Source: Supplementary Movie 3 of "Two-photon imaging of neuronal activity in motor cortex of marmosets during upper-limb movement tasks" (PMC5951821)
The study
The authors train head-fixed common marmosets, trunk held by a jacket, to move a cursor on a screen with a hand-held manipulandum, and image motor cortex neurons by two-photon microscopy during the task.

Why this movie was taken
It shows imaging day 1 (first imaging session, after training) of the two-target reaching task in marmoset A, which works the pole with its left arm. Left panel: layer 2/3 of right primary motor cortex, about 250 µm deep, field 509 × 509 µm; neurons express the calcium sensor GCaMP6f from injected AAVs (grey, brighter when calcium rises). Right panel: task screen; white square = cursor, grey box = fixation square, green box = target, shown above or below fixation at random in each trial. Motion-corrected; acquired at 30 frames per s, each image an average of 60 frames, played at 10× speed. No clock or scale bar is visible in the frames supplied.

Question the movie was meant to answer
Can the activity of individual neurons be followed while the animal performs the task, and how, if at all, does it relate to cursor movement and target?

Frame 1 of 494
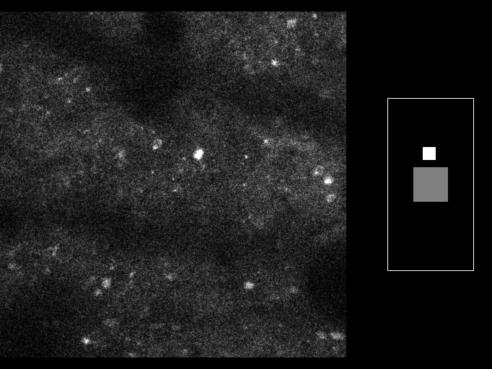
The system is the layer 2/3 circuit of right primary motor cortex, which helps control the opposite, left arm that works the pole. These neurons typically integrate premotor, somatosensory and local input and pass it on, largely to deeper output layers that reach the spinal cord (in rodent whisker motor cortex, layer 2/3 to layer 5 is the strongest local pathway, PMC3014926). When a neuron spikes, calcium enters through voltage-gated channels and binds GCaMP6f, which brightens quickly and fades over hundreds of milliseconds. Fluorescence is therefore a delayed, smoothed trace of firing, blurred further here because each image averages about 2 s of recording. The experiment asks whether single cells can be followed through the reaches, and whether their firing tracks cursor movement or target.

At this moment most labelled neurons are dim. Several, including two cells of a cluster at one side edge of the field (called the lateral cluster here, although the anatomical orientation is not given), appear as rings because the sensor fills the cytoplasm and spares the nucleus. Their middle neighbour and a cell near the field centre are bright and filled; they may be firing, or may simply hold much sensor, and one frame cannot separate these. The haze is probably neuropil, and the dark bands probably shadows of overlying vessels. On the task side, the animal holds the cursor just above the fixation square with no target shown, so no reach is yet instructed.

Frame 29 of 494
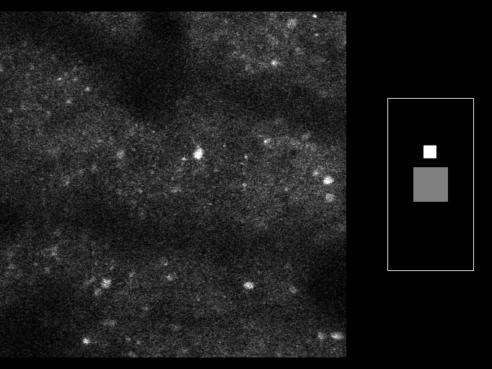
The animal completes the instructed hold but does not reach. Its left arm brings the cursor down to the fixation edge and then inside, and a lower target appears. The cursor stays central for about 3 s and then moves up, away from the target, and the trial ends with fixation back and the cursor above it. The reach was withheld or sent the wrong way.

A neuron at the lateral corner shows the first probable calcium transient. It brightens while the lower target is on and the cursor is still, peaks just before the upward movement, and is fading now. Its immediate neighbour does not change, so refocusing is unlikely; the target, preparation or a suppressed reach could each drive it.

The middle cell of the lateral cluster stays bright throughout, which favours high sensor content over a brief response. The ring-shaped neuron beside the central cell fades within the first 2 s and stays dim, so calcium from earlier activity may be clearing. The clustered rings also collapse into a smaller spot and a filled disc, and the central cell dims by about a quarter before recovering, which suggests a slight focal shift that moved the optical section through these somata.

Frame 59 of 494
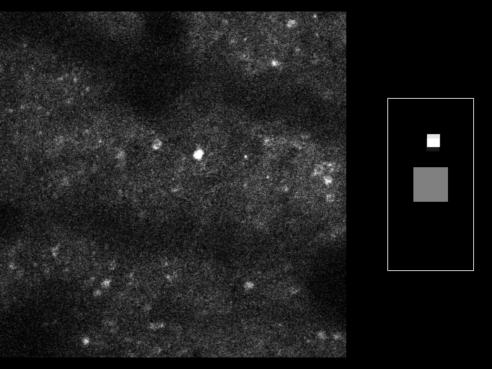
The marmoset runs a second trial and again makes no downward reach: its left arm parks the cursor above fixation, brings it inside, and keeps it still for about 4 s after a lower target appears. The arm then sweeps the cursor up, away from the target, and the trial ends.

The lateral-corner neuron fires again, more strongly. It brightens while the cursor is parked, before it enters fixation, and fades over the next several seconds, through entry and into the target period. The middle lateral-cluster cell and the corner neuron's own neighbour stay steady, so this is probably calcium. With rises both under a target and with none, the cell marks no single task phase.

The tissue then shifts in depth: the clustered rings reopen, and small puncta and several somata fade together. This begins about 3 s before the cursor moves, longer than the averaging window, so bracing or another body movement fits better than the arm movement itself.

The ring-shaped neuron beside the central cell emerges late in this shift and keeps brightening through the upward sweep, after the surrounding cells have settled in their shifted appearance. Probable firing, not focus alone, therefore explains its return.

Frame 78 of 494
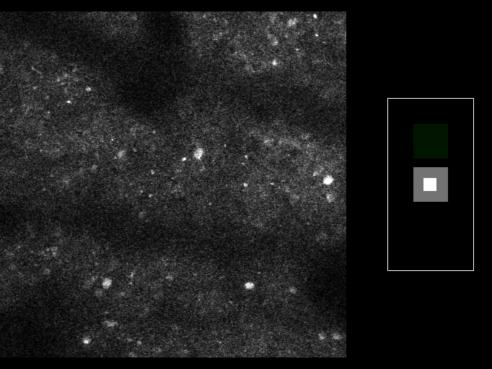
A soma beside the upper vessel shadow shows a small probable calcium rise between trials. It brightens after the previous trial ends, peaks while the left arm holds the cursor above fixation, and has faded by the time the cursor goes inside. Just before it, as the arm lowers the cursor to that parking place, a thin process beside the central cell lights briefly, perhaps a dendrite.

The arm then brings the cursor quickly into fixation and keeps it there as a target appears above, the first upper target. The target is still faint because it has only just come on, so a neural response to it could not yet show.

The tissue moves back in depth before this entry. The upper clustered rings collapse, scattered puncta emerge and the central cell loses its compact outline, while the middle lateral-cluster cell and two somata across the field brighten together. This pattern persists through entry and hold, so these joint changes probably reflect sectioning. The ring-shaped neuron beside the central cell disappears in the same period, which could be calcium clearance, refocusing or both. No neuron shows a distinct rise at cursor entry itself.

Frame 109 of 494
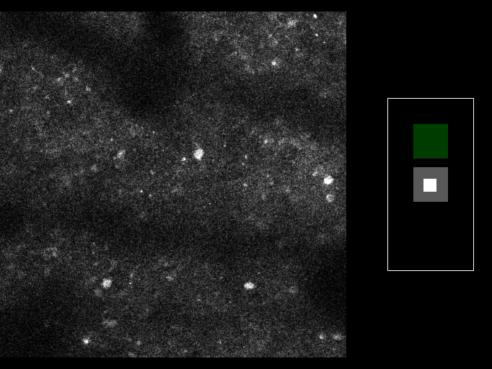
The marmoset fails this upper-target trial by moving the wrong way, and the movement coincides with the broadest burst of probable calcium entry so far. Its left arm keeps the cursor central for about 4 s with the upper target on, then drives it down below fixation, and the target is withdrawn.

Around this downward movement several structures brighten together: the ring-shaped neuron beside the central cell, a soma at the edge of the lateral group, two small somata elsewhere and a thin process across the field. They peak while the tissue is returning to its earlier section and fade as it settles; they were dim when the same section was crossed on the way out, so firing fits better than refocusing. Movement, an error signal, the lost reward or a startled posture change could each recruit them.

The tissue shift itself begins about 3 s before the cursor leaves its hold: the middle lateral-cluster cell and a soma across the field dim, the upper ring opens and puncta fade. I earlier placed some shifts between trials, but this one starts with the target on and the arm still. It reverses as the arm brings the cursor back to the fixation edge, pauses, then enters as another upper target appears. That later entry evokes no distinct rise.

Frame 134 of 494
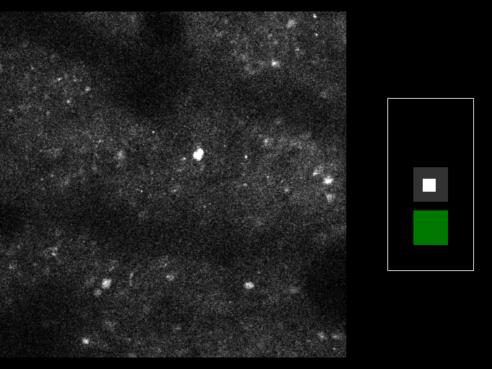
The animal makes its first true reach: its left arm drives the cursor from the hold into the upper target for about a second, then back to centre. The target stays on for about 2 s more, during which the cursor drifts up again without entering it. The arm then settles in fixation and holds as a lower target appears.

No neuron brightens clearly as the cursor enters the target. Once the arm has returned, a cell below the lateral cluster shows a probable calcium rise and fades before the next target. The ring-shaped neuron beside the central cell brightens only weakly over the same period.

With the reach, the middle lateral-cluster cell and two somata across the field dim, the upper ring opens and puncta fade; these changes only partly reverse by the next hold. Arm movement or bracing probably displaces the tissue, though licking for reward could do the same.

The central cell brightens as the others dim and stays bright. The incomplete return of the section accounts for much of this, and its core is already at the top of the display range, so it gives little evidence of a sustained calcium rise.

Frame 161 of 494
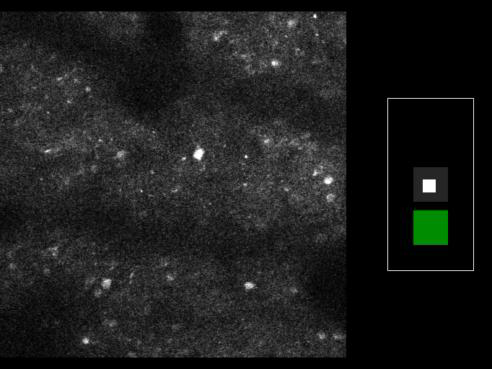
A soma beside the upper vessel shadow shows one of the strongest calcium transients so far, around the arm's return from a lower target. Barely visible during the earlier hold, it brightens once the cursor has turned back and fixation is about to reappear, peaks as the cursor nears fixation, and fades during the next hold. It is probably the soma that rose weakly between two earlier trials. Across the field, the thin process seen after the wrong-way movement lights up with it and fades by the time another lower target appears. Surrounding cells have nearly regained their earlier appearance by the peak and keep it, so firing fits better than refocusing. The return movement, reward licking or a delayed response to the reach could each be responsible.

During the downward reach itself, the first completed one, the ring-shaped neuron beside the central cell brightens moderately and fades on the return. The equally large tissue shift of the preceding upward reach left it nearly dark, so some firing is likely. The cell below the lateral cluster rises as the cursor comes back, as it did after the upward reach.

The middle lateral-cluster cell dims and rings open, then both reverse, so the probable tissue shift accompanies reaches in either direction. The central cell dims as the section recovers, which fits focus rather than a task signal.

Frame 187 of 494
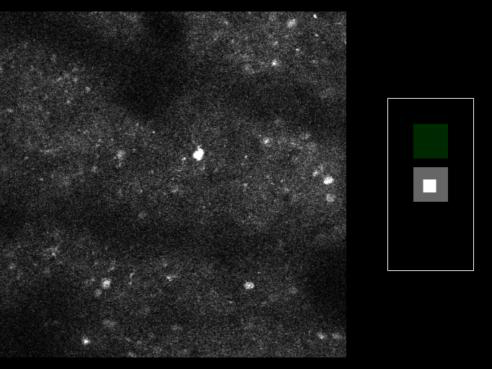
The left arm completes another downward reach, and the ring-shaped neuron beside the central cell shows its strongest probable reach-related calcium entry so far. It is barely visible during the preceding hold, emerges as the cursor sweeps into the lower target, peaks while the cursor rests there, and is fading before the cursor leaves. Its dark, nucleus-sparing centre is clear at the peak.

The tissue again shifts with the reach: the middle lateral-cluster cell dims, its upper neighbour opens, and both recover on the return. That shift could help reveal the ring neuron, but the neuron fades while the cluster is still altered, and a comparable shift on the earlier upward reach left it almost dark, so refocusing alone fits poorly. Firing could reflect reaching down, holding the target or arm feedback. A thin structure above the cluster also brightens while the cursor is in the target. The lateral-corner neuron stays dim throughout, so its earlier rises are not a fixed part of a downward reach.

The central cell stays bright throughout. The arm then returns the cursor to fixation in steps, and the new upper target is too recent to judge any response.

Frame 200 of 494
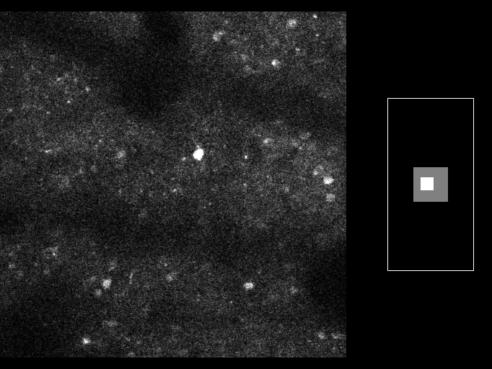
A soma beside the vessel shadow, probably the one that brightened on the earlier return from a lower target, shows a likely calcium rise, now after an upward reach. The left arm drives the cursor into the upper target and then back to centre while the target is still on. The soma stays barely visible throughout and emerges only as fixation reappears with the cursor already inside. Its neighbours barely change at that moment, so firing fits better than refocusing. A rise after both directions argues against a purely direction-specific signal, and its lateness suggests post-reach settling, reward licking or anticipation of the next trial.

The ring neuron beside the central cell stays at baseline through this reach. That could reflect a preference for downward reaches or trial-to-trial variability. The upper cluster ring opens after the reach, but the tissue shift is less than half as large as on the two downward reaches and has mostly reversed by now, so focus is a weaker obstacle to reading this trial. The central cell remains bright.

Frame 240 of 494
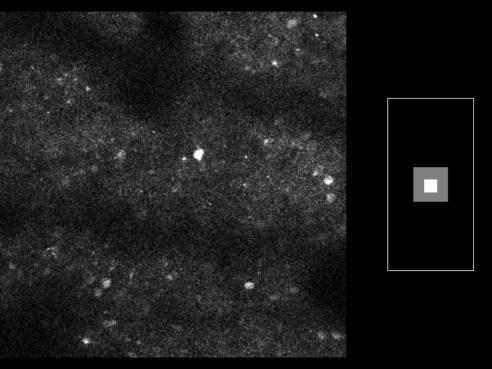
A neuron lying just beside the steady bright soma near the dark vessel area at the lateral corner fires what is probably a strong burst while the left arm holds the cursor in fixation. It is barely visible at first, then brightens abruptly together with a small adjoining spot, probably part of one of its dendrites. It falls to half within about 3 s but takes some 8 s to fade almost away, far longer than GCaMP6f decay plus the averaging can explain, so firing probably tapers off rather than stopping at once. A second soma far across the field brightens at the same time. The steady neighbour dips briefly at onset and then recovers while the burst continues, so refocusing is unlikely.

The arm makes only a small cursor correction within fixation around the onset, and no target is seen. The tissue shifts slightly with it, so a body movement probably accompanies the correction. Firing could reflect that adjustment, posture, preparation or something unrelated to the task; it needs no large reach.

The soma by the upper vessel shadow, a different cell, has faded before this burst and stays dim despite the continued hold, so holding alone does not keep it active. The central cell stays bright.

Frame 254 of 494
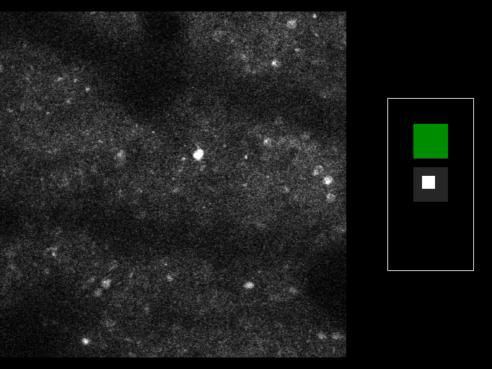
The left arm makes another upward reach, but no neuron shows a distinct calcium rise with it. The target appears while the cursor is still at centre. The arm then sweeps the cursor into the target and quickly back, and the cursor rests near centre while the target stays on. The faint overlap of target and fixation now is probably averaging across a trial change.

The neuron that burst during the previous hold only keeps fading through this reach. A general signal for arm movement therefore looks unlikely, and preparation or task-unrelated firing remains possible. The soma beside the upper vessel shadow is only faint as the target is about to give way to fixation, without a clear rise yet. The ring neuron beside the central cell stays at baseline, as on the previous upward reach.

During the return, the steady soma beside the bursting neuron dims and the upper clustered ring opens. That soma partly recovers, but the ring stays open, which fits another incompletely reversed tissue shift better than coordinated firing. The central cell remains bright throughout.

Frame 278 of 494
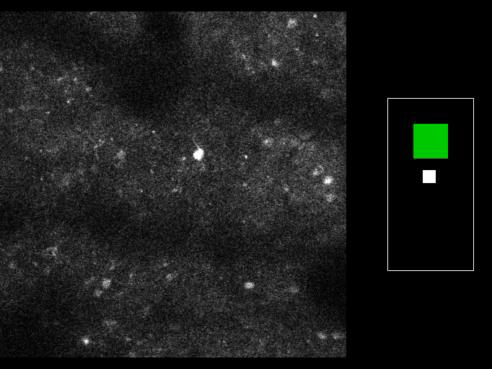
The vessel-shadow soma probably fires again between reaches. It is faint at the trial change, brightens as fixation returns with the cursor already inside, persists through a small cursor correction and the hold, and is falling before the next upper target appears, reaching baseline as the arm moves. This repeats its late rise after the earlier upward reach, so settling, reward or preparation fits better than a reach command. Its decline starts before the tissue shifts, so focus is unlikely to explain it.

The left arm carries the cursor just into the upper target, then back below it while the target stays on. With that reach, the upper clustered ring, which had closed during the hold, reopens, and the filled soma across the field dims. The earlier shift therefore did reverse, only later.

The central cell stays bright, and a thin process, probably a dendrite, becomes clearer above it. Other fine processes also appear, so a new optical section is likelier than local calcium entry. The ring neuron again shows no rise on this upward reach.

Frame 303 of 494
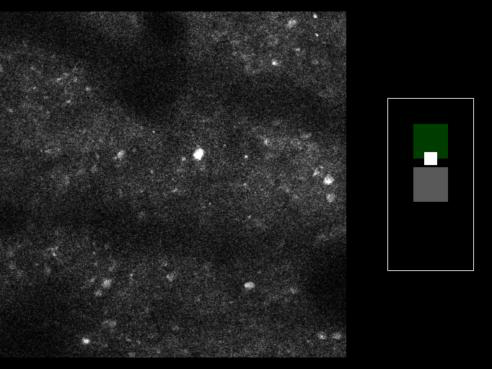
The left arm completes another upward reach, again without a distinct calcium rise in any soma during the movement. It holds the cursor in fixation, keeps it central as the upper target replaces fixation, sweeps into the target within about a second, then settles at its lower edge until the next trial begins. One small punctum near the central cell lights briefly with the movement, perhaps part of a dendrite, but it is too small to assign.

The ring-shaped neuron beside the central cell stays at baseline through reach, target hold and trial change. It has now been essentially silent on every upward reach since the first, which gave only a weak rise, while both downward reaches activated it, so a direction preference looks more likely, though trials are few.

The upper clustered ring collapses during the hold and only partly reopens after the reach, so the tissue shift is probably smaller this time. The central cell stays bright while the thin process above it is lost, which supports my reading of that process as a focal effect.

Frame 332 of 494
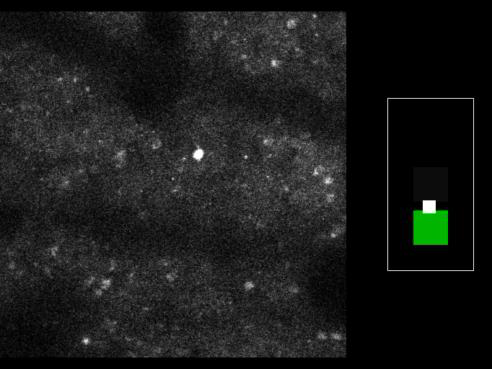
Several neurons show probable calcium entry in sequence during a downward reach, the best evidence so far of reach-related firing. The left arm brings the cursor into fixation, lowers it to just above the lower target, pauses for about a second, sweeps to the target's far side, and then draws back to rest on its upper edge. A soma at the lateral corner brightens during the approach and pause. As the cursor goes deep, that soma is fading, while the ring-shaped neuron beside the central cell rises to its peak. A cell below the lateral cluster peaks last, during the draw-back. The ring is nearly gone now, with the cursor still touching the target.

The tissue probably shifts early in the reach, since the upper clustered ring opens and its middle neighbour dims. Both stay largely altered while the corner soma and ring neuron fade, so firing fits better than refocusing.

The ring neuron has now responded to all three completed downward reaches and at most weakly to upward ones, which favours a downward preference, though few trials are sampled. The corner soma was silent on the two earlier downward reaches, so its lead is not obligatory.

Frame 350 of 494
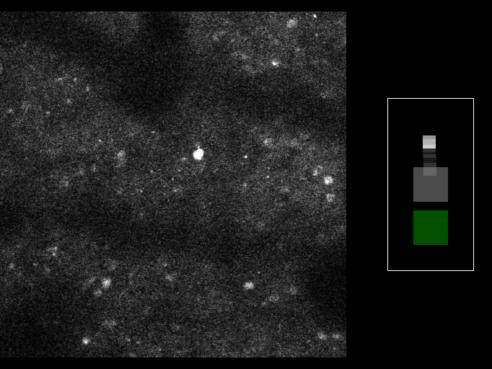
The vessel-shadow soma probably fires again between reaches. It emerges as the left arm brings the cursor up from the lower fixation edge, peaks once the cursor is inside, and is lost around the time the arm starts down toward a new lower target. The neuron beside the steady bright soma, which burst during an earlier hold, brightens weakly with it, together with its small adjoining spot. The lateral cluster keeps its hold appearance as the vessel-shadow soma fades, so firing fits somewhat better than focus, and recurrence favours settling or preparation over a reach command.

The cell below the lateral cluster fades gradually after the earlier downward reach, along with a short streak beside it that is probably its dendrite, as expected for calcium clearance.

The new reach is abandoned: the cursor comes down only to the target's upper edge, and within about a second the arm reverses it upward past fixation and the trial ends. Neither the below-cluster cell nor the ring neuron responds. Because the target is not entered, this does not contradict a downward preference, but it suggests that starting downward is not enough to drive the ring neuron. The upper clustered ring, collapsed during the hold, reopens only slightly, while the central cell stays bright.

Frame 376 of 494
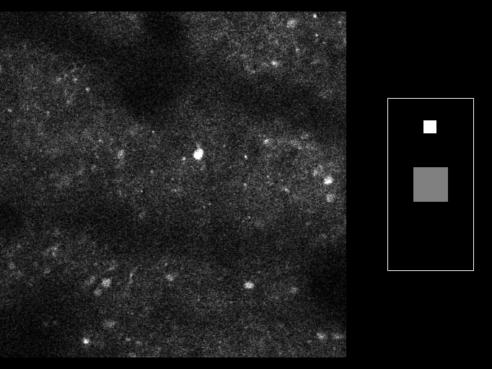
The marmoset completes another approach and hold, but no neuron shows a distinct calcium rise, and no downward reach follows. Its left arm lowers the cursor from above to the fixation edge, pauses, enters and keeps still as a lower target appears. After about a second the arm moves the cursor up instead, well above fixation, and the trial ends. The previous lower-target trial ended the same way, so the animal may be abandoning lower targets or relaxing toward a raised posture.

The vessel-shadow soma stays faint at most through this hold, without its earlier clear rise, so settling in fixation is not enough to drive it every time. The ring neuron beside the central cell stays at baseline; with no downward movement made, the lower target alone evidently does not drive it here.

The upper clustered ring starts to open as the target appears, while the cursor is still central. This leads the movement by little more than a second, within the averaging window, so it cannot by itself show that the tissue shift comes first. A thin process now emerges near a filled soma across the field; refocusing could explain it as easily as dendritic calcium. The central cell stays bright.

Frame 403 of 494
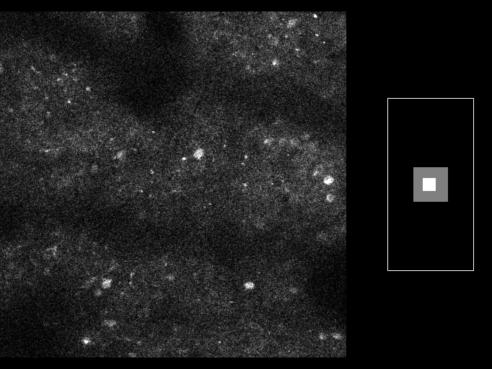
The marmoset delays starting this trial: its left arm keeps the cursor parked well above fixation for about 7 s, then brings it inside within about half a second and holds. No neuron shows a distinct calcium rise during the wait, the entry or the hold so far. A parked arm still needs postural muscle tone, so the quiet suggests that holding this posture does not strongly drive these labelled cells, though weak or brief firing could be missed.

The central cell loses brightness, becoming duller and grainier early in the wait and remaining so into the current hold, while the middle lateral-cluster cell brightens. A slow fall from sustained calcium is possible. However, the lower clustered cell opens into a clearer ring, small somata beside the cluster sharpen, and the thin process near the filled soma weakens over the same seconds, so a focal shift fits better. It develops while the cursor is motionless, so no large arm movement is needed; the tissue may be settling back after the last effort. That process's fading favours refocusing over dendritic calcium.

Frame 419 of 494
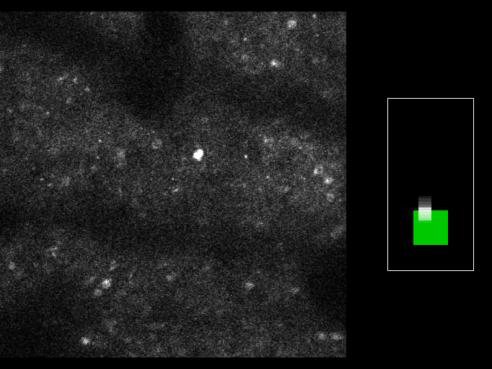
Two neurons fire in sequence around this downward reach, repeating the order seen on the previous completed one and making a task link more convincing. A soma at the lateral corner brightens while the left arm still holds the cursor at centre with the lower target on, peaks as the cursor reaches the target, then fades. The ring-shaped neuron beside the central cell emerges during that entry, peaks about a second later with the cursor deep in the target, and is nearly gone as the arm draws back up. The corner cell may contribute to preparation or initiation, and the ring neuron to execution, holding or arm feedback. The corner cell was silent on two other downward reaches, so its part is optional.

The upper clustered ring opens and its middle neighbour dims at about the time the corner soma starts to rise, but the corner soma's own neighbour does not brighten, and equal shifts on other reaches left the corner dim, so refocusing is unlikely. The ring neuron fades while that shifted section persists. It has now risen on all four completed downward reaches, which strengthens the downward preference.

The central cell regains full brightness with the shift, making its previous dulling more likely focal than a fall in calcium.

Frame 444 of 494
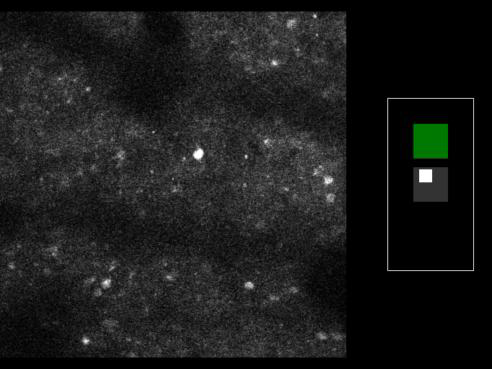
The neuron beside the steady bright soma near the lateral corner probably fires again, repeating its earlier burst during a hold. Its soma and small adjoining spot light up together as the left arm brings the cursor back from below fixation toward centre. They begin to fade in the hold, then brighten a second time around the upward reach that follows, and leave only a faint trace now. The upper clustered ring collapses before the first rise, and the steady neighbour dims slightly during the second, so firing fits better than refocusing. Its earlier rises also came with small or centring movements near fixation, which suggests positional adjustment or preparation, but the second rise shows that a reach and return may also engage it.

The ring neuron disappears as the arm leaves the lower target, and the cell below the lateral cluster fades more slowly, as after the earlier downward reach. Neither responds when the arm then sweeps into the upper target and back. That supports a downward preference for the ring neuron. The central cell stays bright.

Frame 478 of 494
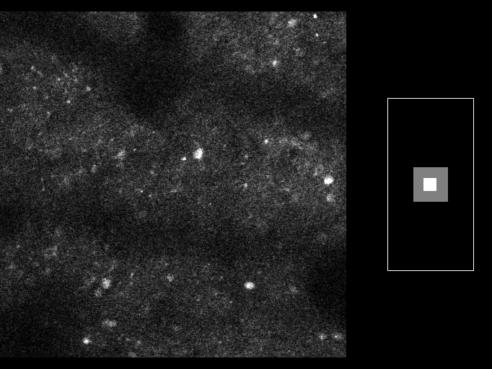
The animal abandons another lower-target trial at once. Its left arm holds the cursor in fixation, a lower target appears, and within about a second the arm moves the cursor up and the trial ends. The cursor then stays parked just above the square for several seconds before re-entering. No neuron shows a distinct calcium rise with the hold, the brief target, the upward movement or the wait, which again suggests that maintaining these postures does not strongly drive the labelled cells. The ring neuron stays at baseline, but with no downward movement this does not test its preference.

The neuron that burst on the earlier return loses its remaining trace and does not visibly fire again on this centring or re-entry. Small positional adjustments are therefore not enough to drive it every time.

After the upper-target trial ends, the central cell becomes smaller and grainier, a spot beside it sharpens, and the middle lateral-cluster cell and a steady soma across the field brighten. These coordinated changes fit tissue returning toward its hold position better than firing.

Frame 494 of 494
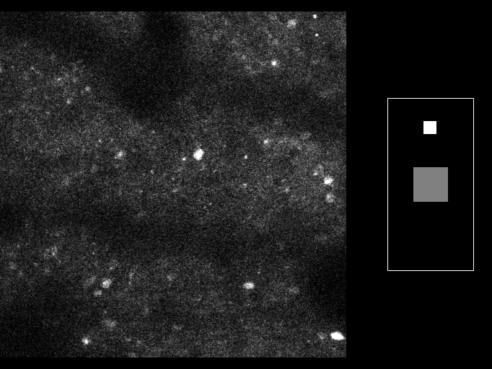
The lateral-corner neuron probably fires strongly as the arm moves away from a lower target, giving one of the clearest calcium rises in the movie. It stays dim for about 3 s while the left arm holds the cursor at centre with the lower target on, starts to brighten as the arm drives the cursor up instead of down, and is brightest now, with the cursor parked above fixation after the trial has ended. Its immediate neighbour does not brighten with it, so refocusing is unlikely. The lower clustered ring opens before the main rise, and the middle lateral-cluster cell dims slightly, marking another, smaller tissue shift.

This is the same corner soma that led two downward reaches. Firing with an upward, wrong-way movement weakens my preparation-for-downward reading; movement initiation in general, the raised arm posture, frustration or licking are alternatives. No downward reach is made, and the ring neuron shows no response, so the lower target alone does not drive it.

Overall, single neurons can be followed during the task. The ring neuron is the most consistent, rising on every completed downward reach, while the others are varied; firm tuning needs many aligned trials.

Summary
Layer 2/3 neurons in right primary motor cortex integrate premotor, sensory and local input and help control the left arm. When they spike, calcium enters and GCaMP6f brightens. Each image is a sliding average of about 2 s, advancing by about a third of a second, so the movie spans about 165 s and only coarse timing can be read.

The marmoset runs 17 trials, 10 with lower and 7 with upper targets. Its arm enters the target in 10 (4 lower, 6 upper). In six others it waits and then moves the opposite way, and one downward reach is abandoned at the target edge (345–350). Most labelled cells stay steady. A ring-shaped neuron rises on all four completed downward reaches (137–147, 163–177, 320–332, 408–419). A lateral-corner soma rises five times (21–28, 32–50, 316–325, 406–416, 487–494). The soma by the upper vessel shadow rises after some trials (61–72, 146–161, 198–206, 254–268, 338–348). A neuron beside a steady bright soma bursts near fixation (209–235) and again more weakly (338–350, 424–444). A wrong-way downward movement coincides with the broadest burst (88–98). The tissue also shifts in depth around many reaches, altering several somata together, so I credit calcium only where cells change independently of that shift.

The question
The movie answers the first part clearly. Individual neurons can be followed while the animal works: the central cell, lateral cluster and corner pair are recognisable from frame 1 to 494. At frame 494 one corner soma is very bright while its neighbour stays dim, so single-cell activity is resolved.

For the second part, one neuron gives fair evidence. The ring neuron rises on four of four completed downward reaches and is silent on five of six upward ones, with a weak rise on the first (117–126) although that tissue shift was just as deep. It stays dark in three trials where a lower target was shown but the arm moved up (369–375, 456–459, 479–490), so the target alone does not drive it. It also rises around two failed trials, one with a downward (88–96) and one with an upward movement (55–62). In the study's day-10 movie of the same field, a ring-shaped neuron at the same position rises in about eight of ten lower-target trials and in none of eight upper-target trials, with similar tissue shifts in both. Other cells respond variably. Few trials and averaging prevent separating movement, held posture, arm feedback and reward.

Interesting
First, the corner soma peaked about 1.3 s before the ring neuron on two downward reaches (316–332, 404–419). Both cells share the same averaging, so the order is reliable, but the corner was silent on the other two downward reaches and fired with upward or no movement elsewhere. It may signal initiation or general readiness rather than direction. Confidence is moderate in the order, low in the meaning. Unaveraged traces aligned to target and movement onset over many trials would test it.

Second, the vessel-shadow soma and the bursting neuron are active mainly around returns and holds, but not every time. They may signal postural settling, reward or anticipation. Confidence is moderate in the calcium rises, low in their meaning. Recording muscle activity and licking while varying reward delay could separate these.

Third, on two trials (46–58, 78–91) the tissue shift began about 3 s before any cursor movement, longer than the averaging window. Bracing or another body movement may displace the brain before, or without, a reach; in running mice, axial shifts of up to 5 µm are common (PMC7318612). Confidence is moderate in the displacement, low in its cause. A calcium-insensitive red marker imaged in several planes, with body video, would test it.

The persistently bright central cell mostly follows the tissue shift and is partly saturated in the display, so it says little about the task. Nucleus-filled GCaMP6 neurons can respond abnormally (PMC9699699), a possible but untested reason for its steadiness.

